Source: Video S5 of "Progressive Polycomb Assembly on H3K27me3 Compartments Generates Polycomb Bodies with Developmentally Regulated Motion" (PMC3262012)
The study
The authors film fluorescently tagged Polycomb group proteins and histones in nuclei of living Drosophila embryos at several developmental stages, and track how Polycomb (PC) bodies, the nuclear foci where PC protein accumulates, and chromatin domains are positioned and move.

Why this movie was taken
To view PC bodies and bulk chromatin together in the same nuclei. Embryos at developmental stage 15 express PC-GFP (Polycomb protein; shown green) and histone H2B-RFP (chromatin; shown red, expressed ubiquitously). The embryos are untreated; the methods say that epidermal cells in the anterior part of the embryo were imaged. The file opens with a title card and contains more than one sequence. The text describes 2D images every 500 ms for 15 s, and 3 µm-thick volumes every 6 s for 3 min; the last sequence is labelled "Stage 15 4D during 3 min" and is a 3D rendering with X/Y axis arrows in the corner. The exact order of the earlier parts is not known. No running clock or scale bar is seen in the frames checked, and playback may repeat frames.

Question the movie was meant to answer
How do the position and motion of PC bodies compare with those of the surrounding chromatin over seconds to minutes?

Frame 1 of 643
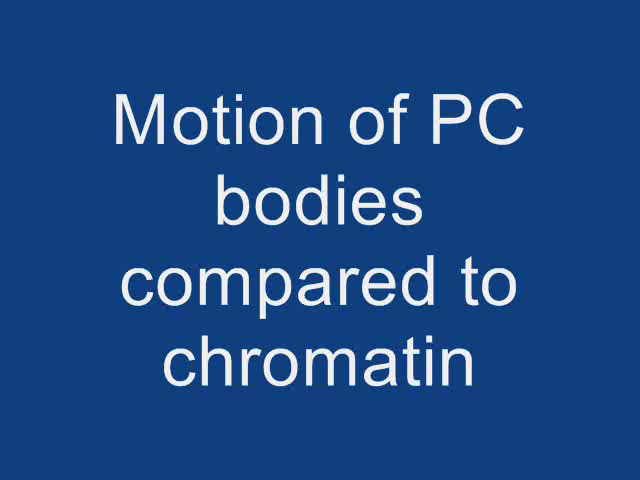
Polycomb (PC) is a chromatin-binding subunit of Polycomb repressive complex 1. From other work, its chromodomain binds histone H3 trimethylated on lysine 27, a mark deposited by PRC2, and the complex keeps developmental genes such as the Hox clusters silent through cell divisions. In fly nuclei, PC concentrates in foci called PC bodies, where silenced target genes reside, sometimes several together. Individual PC molecules exchange within seconds to minutes, so a body can persist while its protein turns over, probably because the underlying chromatin fibre holds the binding sites in place.

The cells here are epidermal cells of stage 15 embryos, late in embryogenesis, when most have stopped dividing and are differentiating. PC-GFP reports where Polycomb accumulates, and H2B-RFP reports nucleosome density, so dense and sparse chromatin can be told apart. If PC bodies are chromatin domains, they should jiggle within limits and move along with their neighbouring chromatin; if they are independent protein assemblies, they should wander through the spaces between it. Whole-nucleus drift or rotation could mimic shared motion and must be separated out.

This frame is only the title card, announcing the comparison of PC body and chromatin motion; it shows no nuclei, so their state cannot yet be judged.

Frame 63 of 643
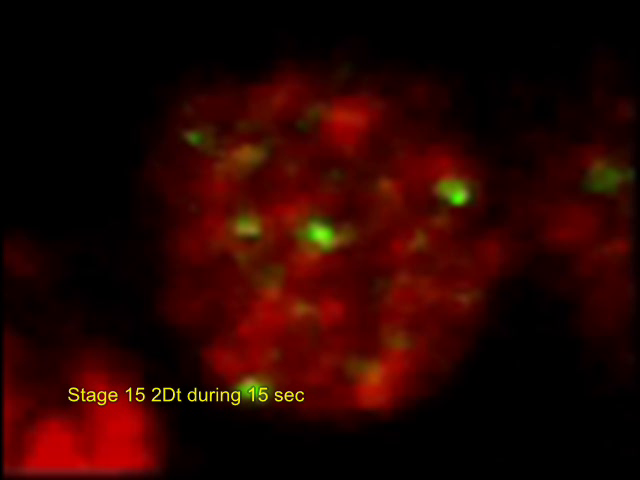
This epidermal nucleus is in interphase, and its Polycomb is unevenly distributed: PC-GFP gathers in a few strong bodies, one deep inside and others near the nuclear edge, among many fainter foci. The uneven brightness probably reflects how much target chromatin each focus holds. In other work, large silenced domains such as the Hox clusters, with homologues paired or several loci together, form the strongest bodies, while smaller targets give weak ones.

H2B-RFP shows decondensed but patchy chromatin, with no mitotic chromosomes. The densest patches, possibly heterochromatin, mostly lack strong PC bodies; the bodies lie beside them or in chromatin of intermediate density. That would fit silenced euchromatic genes compacted locally rather than constitutive heterochromatin, though strong PC signal can mask H2B in the overlay. The much stronger H2B in one neighbouring nucleus could be denser chromatin or more reporter.

This is the first view of the 15-second sequence, so motion cannot yet be judged.

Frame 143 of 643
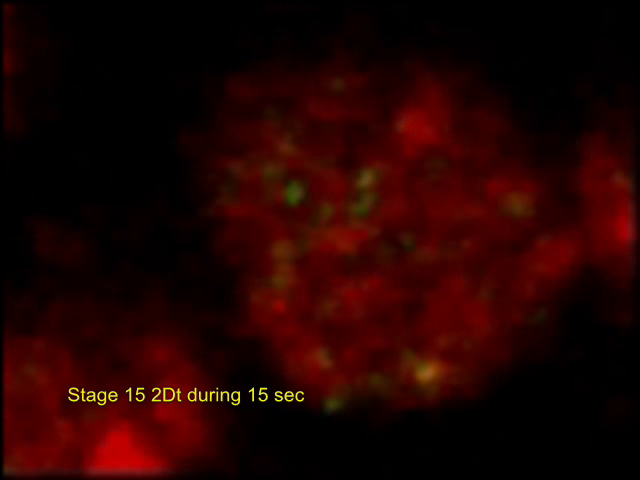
Over these seconds the Polycomb bodies mostly travel with their nucleus rather than through it. The nucleus drifts steadily sideways and both neighbours shift the same way, so this is probably movement of the tissue or embryo, not chromatin dynamics. Against that drift, the PC body near the nuclear edge keeps roughly its place relative to the dense H2B patch at the nuclear top, and another stays at the lower rim. That fits PC bound to chromatin that is locally constrained, though shared drift alone does not prove tethering.

PC bodies also fade and reappear: the edge body weakens, brightens again, then is faint now, while the deep one becomes hard to follow. Bodies probably leave and re-enter this single optical plane; bleaching may add to the overall dimming, since H2B fades too. My earlier link between brightness and target amount therefore needs caution, because focal position clearly contributes. Small local jiggling cannot be separated here from drift and focus.

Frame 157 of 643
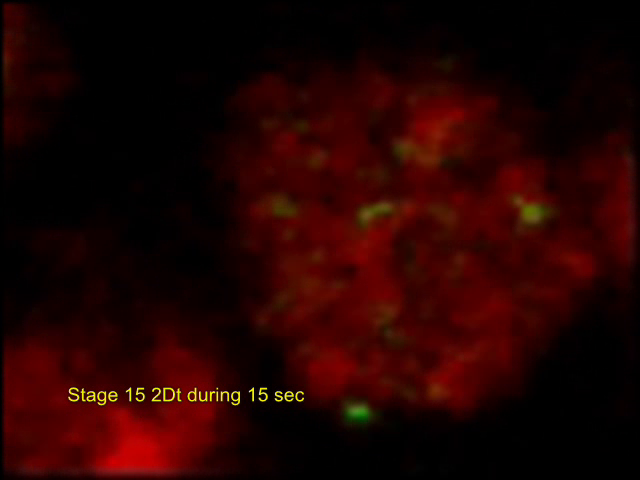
The Polycomb bodies persist at fixed addresses in this nucleus while it keeps drifting. The body near the nuclear edge, faint at the last note, is strong again in the same place relative to the dense H2B patch, and the lower-rim body is now prominent. Both bodies and that patch have shifted by similar amounts in the same direction, which supports locally constrained chromatin.

The fading has a pattern: these two bodies dim together when another PC focus on the lower rim brightens, and the reverse. Small axial movements of the nucleus through the plane would explain this better than PC unbinding and rebinding at each site.

The lower-rim body lies just beyond the main H2B mass, an exception to my earlier placement of bodies beside or in chromatin. It may sit on sparse peripheral chromatin that H2B-RFP barely reveals. The central PC cluster changes shape, possibly through local jiggling of neighbouring foci, though changing optical section could do the same.

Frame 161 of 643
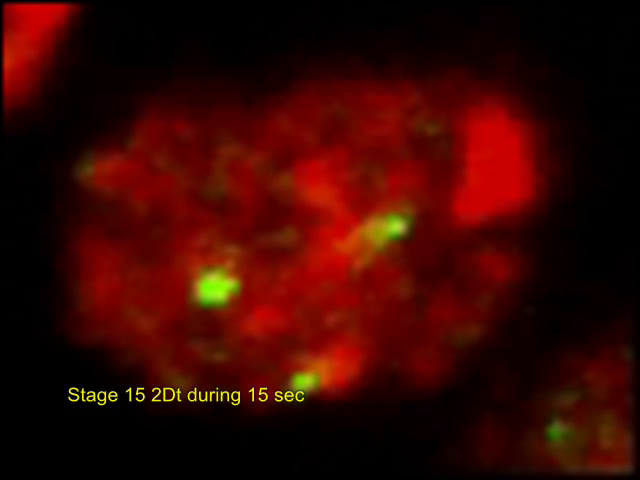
The movie has cut to a different interphase nucleus, so this is a second example of Polycomb organisation and the abrupt change is not a rearrangement. This nucleus concentrates PC in three strong bodies: one inside moderately dense chromatin, one at the end of a denser chromatin strand near the centre, and one on the lower rim beside a dense H2B patch. Weaker foci are scattered elsewhere, and a neighbouring nucleus also has a PC focus.

A large, compact H2B block near the nuclear edge is probably the chromocentre, where fly pericentromeric heterochromatin clusters. No PC body lies in it, which strengthens the earlier view that strong bodies avoid the densest chromatin, although saturated H2B could hide weak PC. In other work, HP1-bound heterochromatin and Polycomb domains are largely separate compartments.

The block and rim patch will serve as internal landmarks for judging PC body motion; none can be judged yet.

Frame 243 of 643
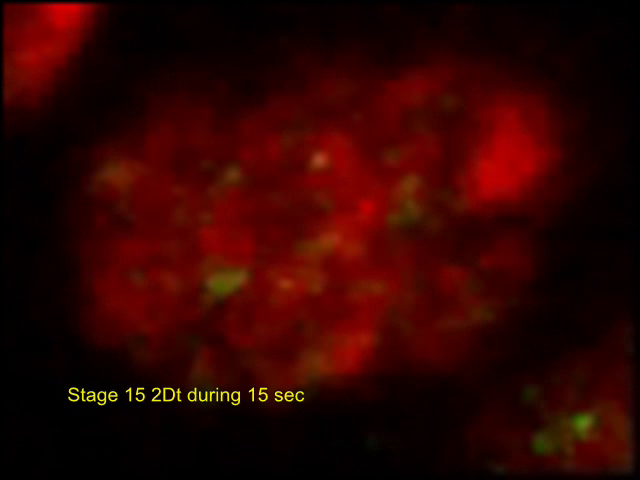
The Polycomb bodies in this nucleus keep their addresses while shifting locally. Over less than 15 s, the deep-interior body and the one between the central chromatin and the probable chromocentre stay in their own neighbourhoods, neither crossing the nucleus nor merging. The chromocentre and rim patch drift slightly with the nucleus, and the bodies broadly follow. The deep body also makes small back-and-forth steps, consistent with a chromatin segment jiggling within limits, though changing focus could contribute.

The bodies dim and recover unevenly: the central and rim bodies weaken while the deep one stays strong, all three then fade, and the deep one returns sharply at its old site before weakening again. Recovery rules out bleaching alone, and small axial motions or nuclear tilt explain it more simply than PC loss and rebinding. The central body goes from compact to elongated, apparently fragmented, round and then two-lobed, so it may contain several linked chromatin segments, but changing optical section could produce the same shapes.

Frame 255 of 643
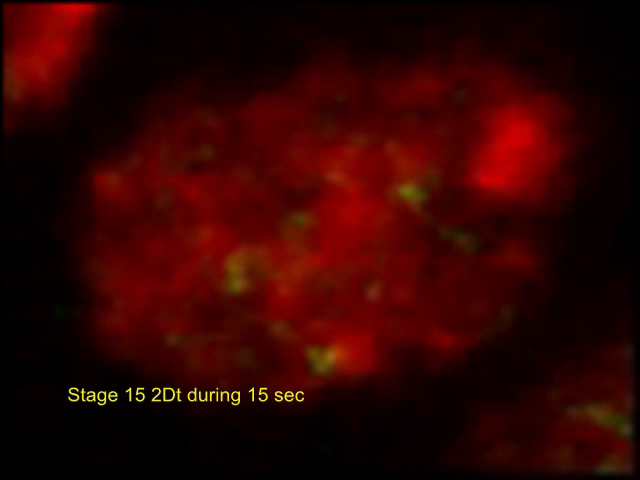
The Polycomb bodies again hold their addresses, now through what is probably about two seconds of nuclear time. The central body, diffuse and two-lobed at the last note, returns as one compact focus at the same site beside the probable chromocentre, stays strong, then weakens. That recovery argues against lasting fragmentation and favours a single chromatin domain seen at changing angles or depths.

The deep body stays in its neighbourhood but goes from elongated to compact, two-lobed and finally a diffuse curve. The rim body re-emerges against its dense H2B patch as the other two fade, which fits slight nuclear tilt or axial motion better than PC moving between sites.

Fine H2B texture also changes between time points while the chromocentre persists, so local chromatin jiggling, focus shifts and noise are mixed together here. A faint PC trail joins the central body to a neighbouring focus; it could be linked target chromatin, but one time point cannot establish that.

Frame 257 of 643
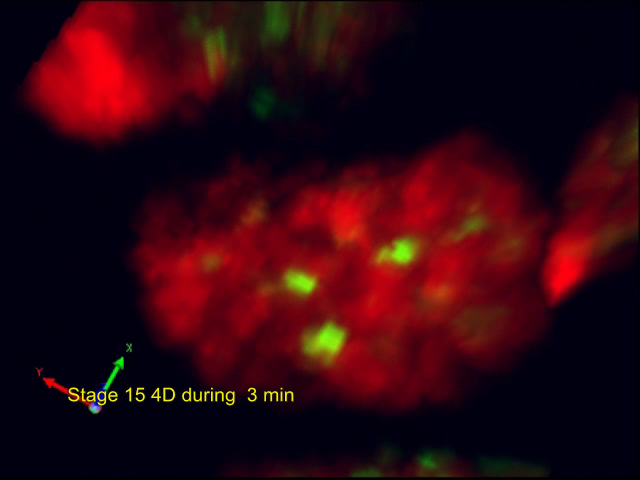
The movie has cut to the three-minute volume series, so the new arrangement is not a rearrangement of Polycomb bodies; whether this is the same nucleus cannot be told. This interphase nucleus again concentrates PC in three strong bodies, alongside several weaker foci, so a few dominant bodies among minor ones recurs at this stage. The strong bodies lie in the interior, among or beside H2B patches of intermediate density, while the brightest H2B patch in this nucleus holds no strong body. That agrees with the earlier nuclei, though overlap in a rendered volume depends on viewing angle.

Sampling through 3 µm of depth should make small axial movements less able to mimic PC loss. With volumes every 6 s, the series can also test confinement: bodies tethered to chromatin should keep exploring the same neighbourhoods over minutes, whereas freely wandering ones should move progressively farther away. This opening view shows no motion yet.

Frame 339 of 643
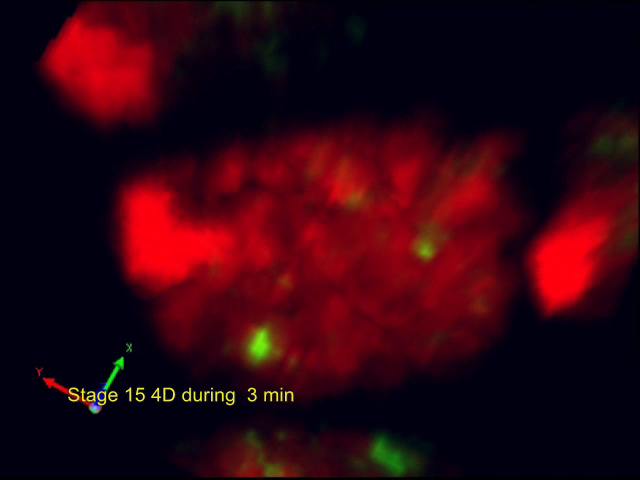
The main Polycomb body moves through its nucleus toward one pole here, instead of only riding along with it. Over about 80 s (13 volume steps) it shifts by more than a quarter of the nuclear length, and its spacing from the compact H2B block at that pole, probably the chromocentre, falls by about a third. A weaker focus on the far side of the nucleus moves much less.

The nucleus also tilts or shifts through the imaged depth. The H2B block comes into view and grows within about half a minute, while a neighbour's dense block fades and returns; chromatin is unlikely to condense and decondense this way. One of the three strong PC bodies drops out at once, the other fades in and out and is lost after about 30 s, and I expected the volumes to guard against such losses too confidently: 3 µm probably does not span the nucleus. The main body itself fades to a trace for one volume, just as a far-side focus flares, and then reappears farther toward the pole, on a path that fits the same body but does not prove it.

Nuclear tilt could produce unequal shifts at different depths, but a real excursion of that chromatin domain remains possible. No strong PC body enters the chromocentre.

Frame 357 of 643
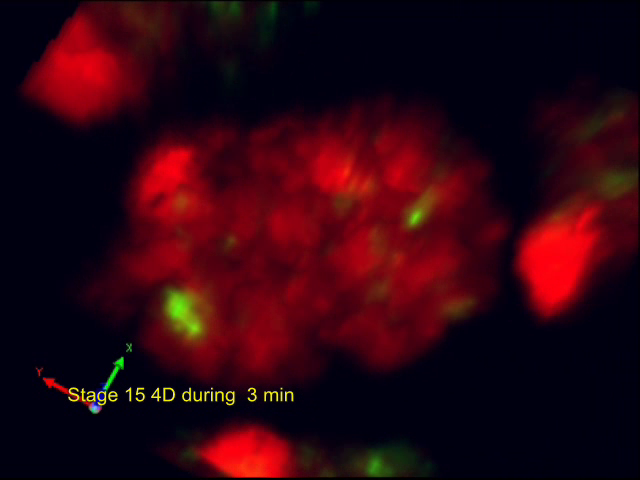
The nucleus keeps shifting and probably rolling through the imaged depth, while its main Polycomb body stays in the chromocentre's neighbourhood. Across three successive volumes (about 18 s), the chromocentre shrinks to a small remnant, mostly in a single 6 s step, as a neighbour's dense H2B block comes into view. Both are better explained by tissue or nuclear motion than by chromatin decondensing and condensing within seconds.

The PC body moves on toward the chromocentre's pole but keeps roughly the same distance from the chromocentre, whereas its distance from the far-side focus widens by about a third. This could mean a body confined near the chromocentre and carried with it, but rotation also changes such projected distances.

The body brightens, fades to thin strands, then returns bright and two-lobed. The far focus is brightest during that fade, so tilt again seems likelier than PC unbinding and rebinding. The lobes may be linked target loci jiggling separately. A weak PC focus now overlaps the chromocentre remnant, probably at its edge or at another depth.

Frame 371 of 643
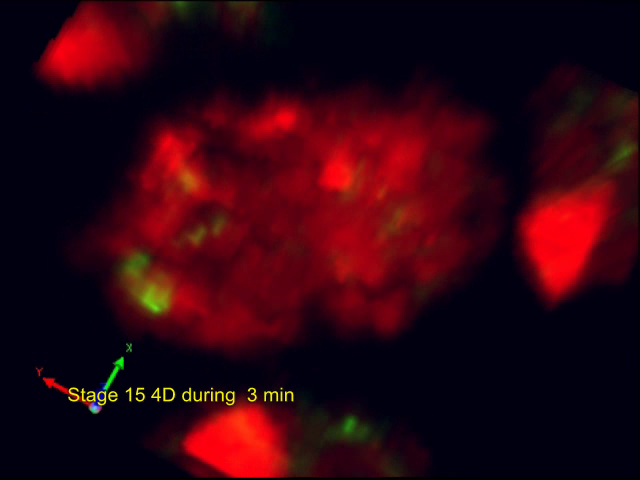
The main Polycomb body stays at its address near the nuclear edge while its visible shape changes, across what are probably two volume steps (about 12 s). It goes from two bright lobes to a dimmer, elongated focus, then a broader two-lobed patch. The recurring lobes fit several linked chromatin segments in one domain, although changing depth or rendering could produce the same shapes.

The neighbours drift together, but the body moves sideways more than they or the dense H2B block do. It ends nearly as far from that block as before, so it swings around it rather than escaping. Nuclear roll explains this most simply, since new H2B patches and a pair of weak PC foci come into view, while the far-side focus fades, weakening it as a landmark. Local chromatin movement may add to the swing.

The weak focus overlapping the block fades, then reappears along its inner edge. This supports a site beside the heterochromatin rather than inside it.

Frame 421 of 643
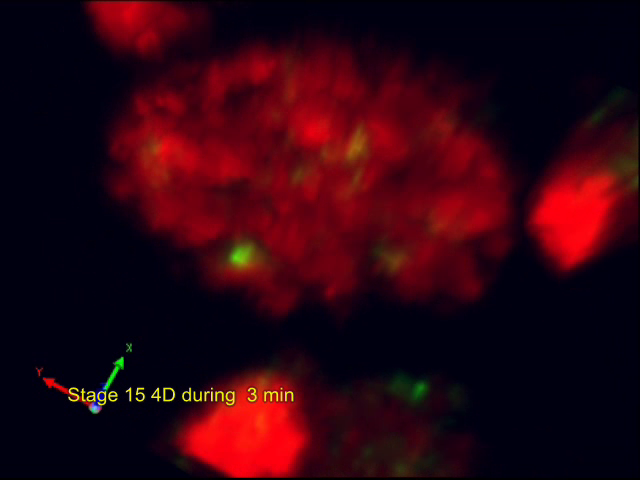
The main Polycomb body now shifts its address relative to the rest of the nucleus, across eight volume steps (about 48 s). It first edges slightly farther toward the pole, dimming and recovering. It then reverses and moves steadily along the nuclear edge, away from the pole, by about a quarter of the nuclear length, while a compact H2B clump in the nuclear interior edges slightly the other way. Its spacing from that clump falls by about a third, whereas its spacing from the chromocentre remnant at the pole varies without a clear trend.

Neighbouring nuclei shift much less sideways, so tissue drift cannot explain this. The H2B pattern immediately around the body moves with it step by step and covers roughly three-quarters of its net sideways path, while H2B across the nucleus does not follow. This is the best support so far for PC travelling on chromatin rather than alone: a whole chromatin neighbourhood moved. Opposite shifts at different depths fit nuclear roll, but coherent movement of a chromatin domain remains possible.

The body alternates between compact and elongated and a companion focus appears briefly, so there is no lasting split. Weak foci across the nucleus also come and go, probably with depth.

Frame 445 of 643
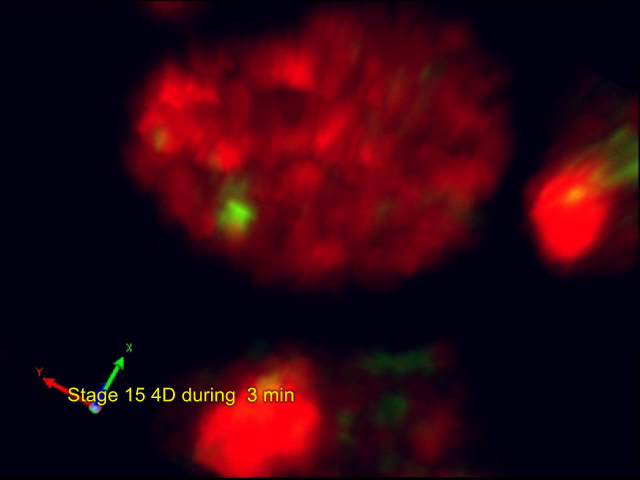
The main Polycomb body stops travelling along the nuclear edge, so its earlier shift now looks less like sustained directed transport. Across about four volume steps (about 24 s), it moves almost at right angles to that path, toward the nuclear interior. The nucleus and two of its neighbours shift the same way, so much of this is tissue motion, but the body moves somewhat farther than the nearby nuclear edge. Dense H2B patches brighten at the nearest pole, where the chromocentre lay, so it has probably come back into the imaged volume. The compact interior H2B clump and central PC foci fade, and the nuclear outline becomes rounder, all of which fit continued roll or tilt.

The body stays beneath a small H2B clump near that pole and ends slightly closer to it, as expected if both belong to the same confined chromatin neighbourhood. The body brightens and broadens, dims, then recovers with a faint PC extension toward the clump. That extension could be linked target chromatin or a separate focus at another depth.

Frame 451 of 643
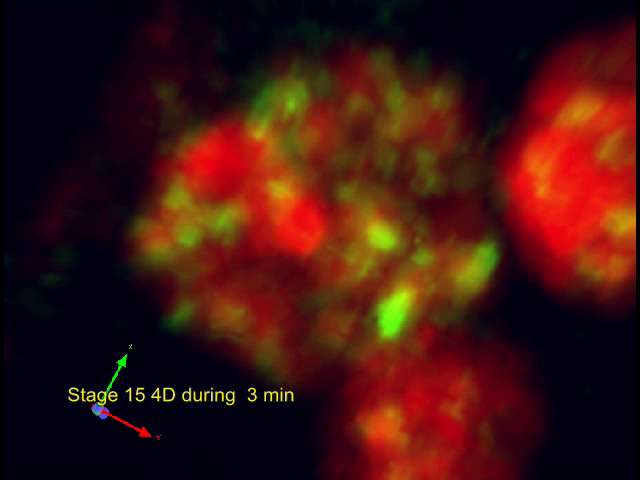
The Polycomb bodies have not dispersed into many foci here: the movie repeats its last volume and then cuts to another view of the volume series, so no time passes for the first nucleus. The reversed Y axis means the rendering is now seen from the opposite face, so this could be the same nucleus near its start or a different one; the arrangement alone cannot settle which. PC-GFP is far brighter throughout this nucleus, which more probably reflects a different nucleus, expression level or display setting than any change in Polycomb binding.

This interphase nucleus shows one dominant PC body near its edge, a smaller interior body, another at the edge beside a neighbouring nucleus, and many weaker foci. That repeats the hierarchy of a few strong sites among many minor ones, probably reflecting target amount as well as depth.

Two compact H2B blocks, perhaps chromocentre heterochromatin, contain no strong PC body, while weaker foci crowd their borders. This supports PC domains lying beside dense heterochromatin rather than within it, though projection could create apparent contacts. The blocks offer new landmarks for testing confinement; motion cannot yet be judged.

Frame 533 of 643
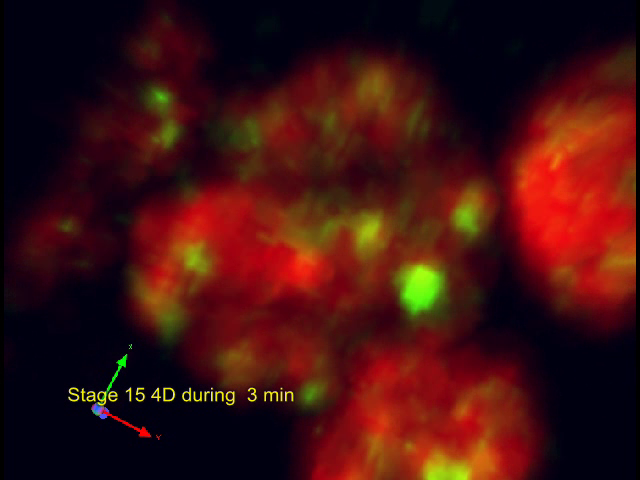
The nucleus now rotates in its cell and carries its Polycomb bodies around with it, over just over a minute. The dominant body moves inward one way while the H2B block nearest it shifts the other way, and the smaller interior body stays nearly still near the pivot. Lines joining these three and the edge body all turn by about 30° in the same sense, with modest changes in spacing, and the H2B pattern of the whole nucleus turns the same way by about 20°. Most of the PC bodies' turn falls in the first half, about 40 s, and then they nearly stop. The brighter neighbour shows no matching turn, so tissue drift alone cannot explain it.

This shared turn supports PC being held in constrained chromatin, and it favours rotation over directed transport for the earlier opposite shifts. The extra 10° of the bodies could be local movement or tilt. The cause of the turn is not visible; cytoskeletal or tissue forces are possible.

The dominant body goes from elongated to round while staying strong. The H2B blocks blur into one broader mass of similar total area as PC foci appear in neighbours, which probably reflects changing depth, not decondensation.

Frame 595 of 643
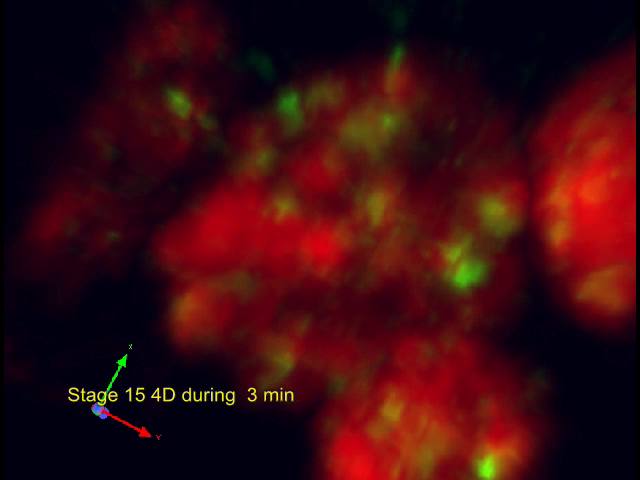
Near-rigid rotation no longer accounts for everything: over about a minute, the nucleus's Polycomb landmarks change spacing. The nucleus and its neighbours drift the same way, so tissue motion explains part of the shift, but the dominant body travels farther than the H2B block and ends roughly a sixth farther from it. This gap opens gradually over the first 25 s or so and then holds. The body's distance from the edge body changes little and does not grow, so these two still behave like one neighbourhood. A second interior focus appears closer to the block for one volume, but the original interior focus is visible beside it at the same moment, so nothing jumped; the newcomer probably entered at another depth.

The dominant body elongates, becomes jagged, then shrinks and dims, ending with a small companion focus beside it. Linked target segments separating could produce the shapes. The dimming needs no loss of PC from its targets: PC-GFP falls across the whole nucleus by more than 40% in this interval, while H2B falls by less than a tenth, so bleaching is probably the main cause, with nuclear tilt adding to it as weak foci appear at the opposite side. A PC focus in a neighbour is still bright at the end, so some sites brighten by coming into depth.

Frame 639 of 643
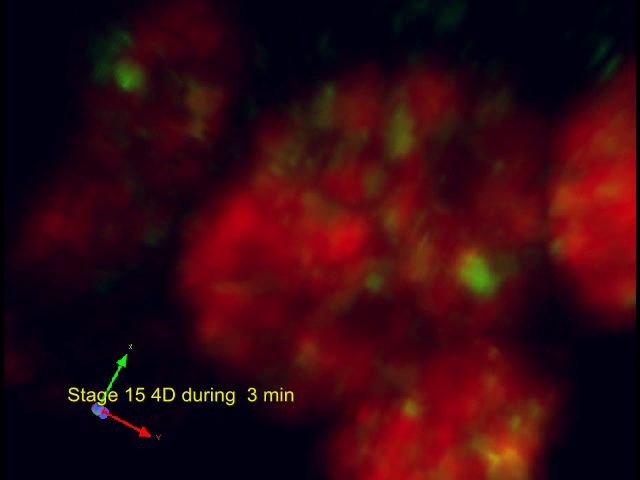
The dominant Polycomb body stays confined while its nucleus drifts, and the widening gap to the H2B block has not continued. Over about 42 s (seven volume steps), body, block and neighbouring nuclei all shift slightly the same way, mostly late. Body-to-block spacing fluctuates by roughly a tenth without growing, so the earlier separation was not the start of steady escape.

The body broadens into two lobes, dims, then returns as a compact focus at the same site, weakens once more and is compact again at the end. It persists, and its companion shows no lasting split. Linked segments jiggling or changing depth could both explain the lobes. The edge body fades from view, so their shared neighbourhood can no longer be tested; PC-GFP keeps falling across the nucleus, so bleaching probably contributes as well as depth.

In one neighbour, PC signal alternates between two sites. Two foci at different depths explain this better than one body jumping back and forth. Overall, bodies mostly move with surrounding chromatin, with limited local excursions.

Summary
Polycomb (PC) binds H3K27-methylated chromatin and helps keep developmental genes silent; this is known from other work. In these stage 15 epidermal nuclei, all in interphase, PC-GFP formed a few strong bodies among many weak foci, mostly beside dense H2B blocks that are probably heterochromatin.

In the two 15 s sequences (frames 63–157 and 161–255), bodies kept their neighbourhoods while nuclei drifted. They dimmed and recovered at the same sites, probably by moving through the focal plane; overall PC-GFP also fell by about half, probably by bleaching.

In the first 3 min series (257–445), the nucleus probably rolled. The main body moved about half the nuclear length toward one pole in projection (271–389), closing its distance to the H2B block there by about a third by 339. It faded to a trace for one volume on the way, so its identity is likely rather than proven. It then came back by about a quarter of the nuclear length (389–421), with the chromatin around it, and stopped.

In the second (451–639), the PC bodies turned together by about 30° and the H2B pattern by about 20° over just over a minute. The dominant body then moved about a sixth farther from the block and stayed confined. No strong body visibly dispersed or merged. PC-GFP fell about fourfold in this series and H2B much less, so late fading of bodies is probably mostly bleaching.

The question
The movie answers partly. Over seconds, PC bodies move mainly with their nucleus and surrounding chromatin, with small local steps (frames 63–157, 161–255). Over minutes, they still travel largely with chromatin. The best evidence is the shared turn before frame 533 and the H2B around the main body, which moved with it between 371 and 421 while chromatin across the nucleus did not; stable spacing up to 639 supports confinement. But whole neighbourhoods can shift far: the main body's long excursion before 389 and the smaller spacing change before 559 show that nuclei do not move as rigid units in projection, though nuclear tilt could produce both. Strong bodies usually lie beside, not inside, the densest H2B (161, 339, 451).

The movie itself gives no calibrated motion: there is no scale bar or drift correction, depth is limited, and few nuclei are shown. It therefore cannot establish whether PC bodies and bulk chromatin have equal mobility.

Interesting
1. One nucleus turned by about 20–30° without a matching turn in its brighter neighbour (451–533). Cytoskeletal forces may rotate individual nuclei, or tissue strain may act unevenly. I am fairly confident of the turn, not of its cause. Test: track a nuclear-envelope marker through whole nuclei, with and without microtubule or actin inhibitors.

2. Bodies repeatedly became elongated or two-lobed, then compact (161–255, 357–421, 595–639). Each might contain several target segments, or paired homologues, that move partly independently. In other work, super-resolution imaging showed that the strongest foci in fly embryos consist of several PRC1 substructures that move rapidly relative to one another (PMC13338358). Confidence is low to moderate here, because changing depth gives similar shapes. Test: label two Hox loci, or both homologues, alongside PC and image at higher axial resolution.

3. Weak PC foci gathered at the borders of dense H2B blocks (371, 451). Target genes might be positioned next to heterochromatin, or projection might create the contact. Confidence is low to moderate. Test: measure PC-to-HP1 distances in three dimensions against randomised positions, then repeat after HP1 depletion.

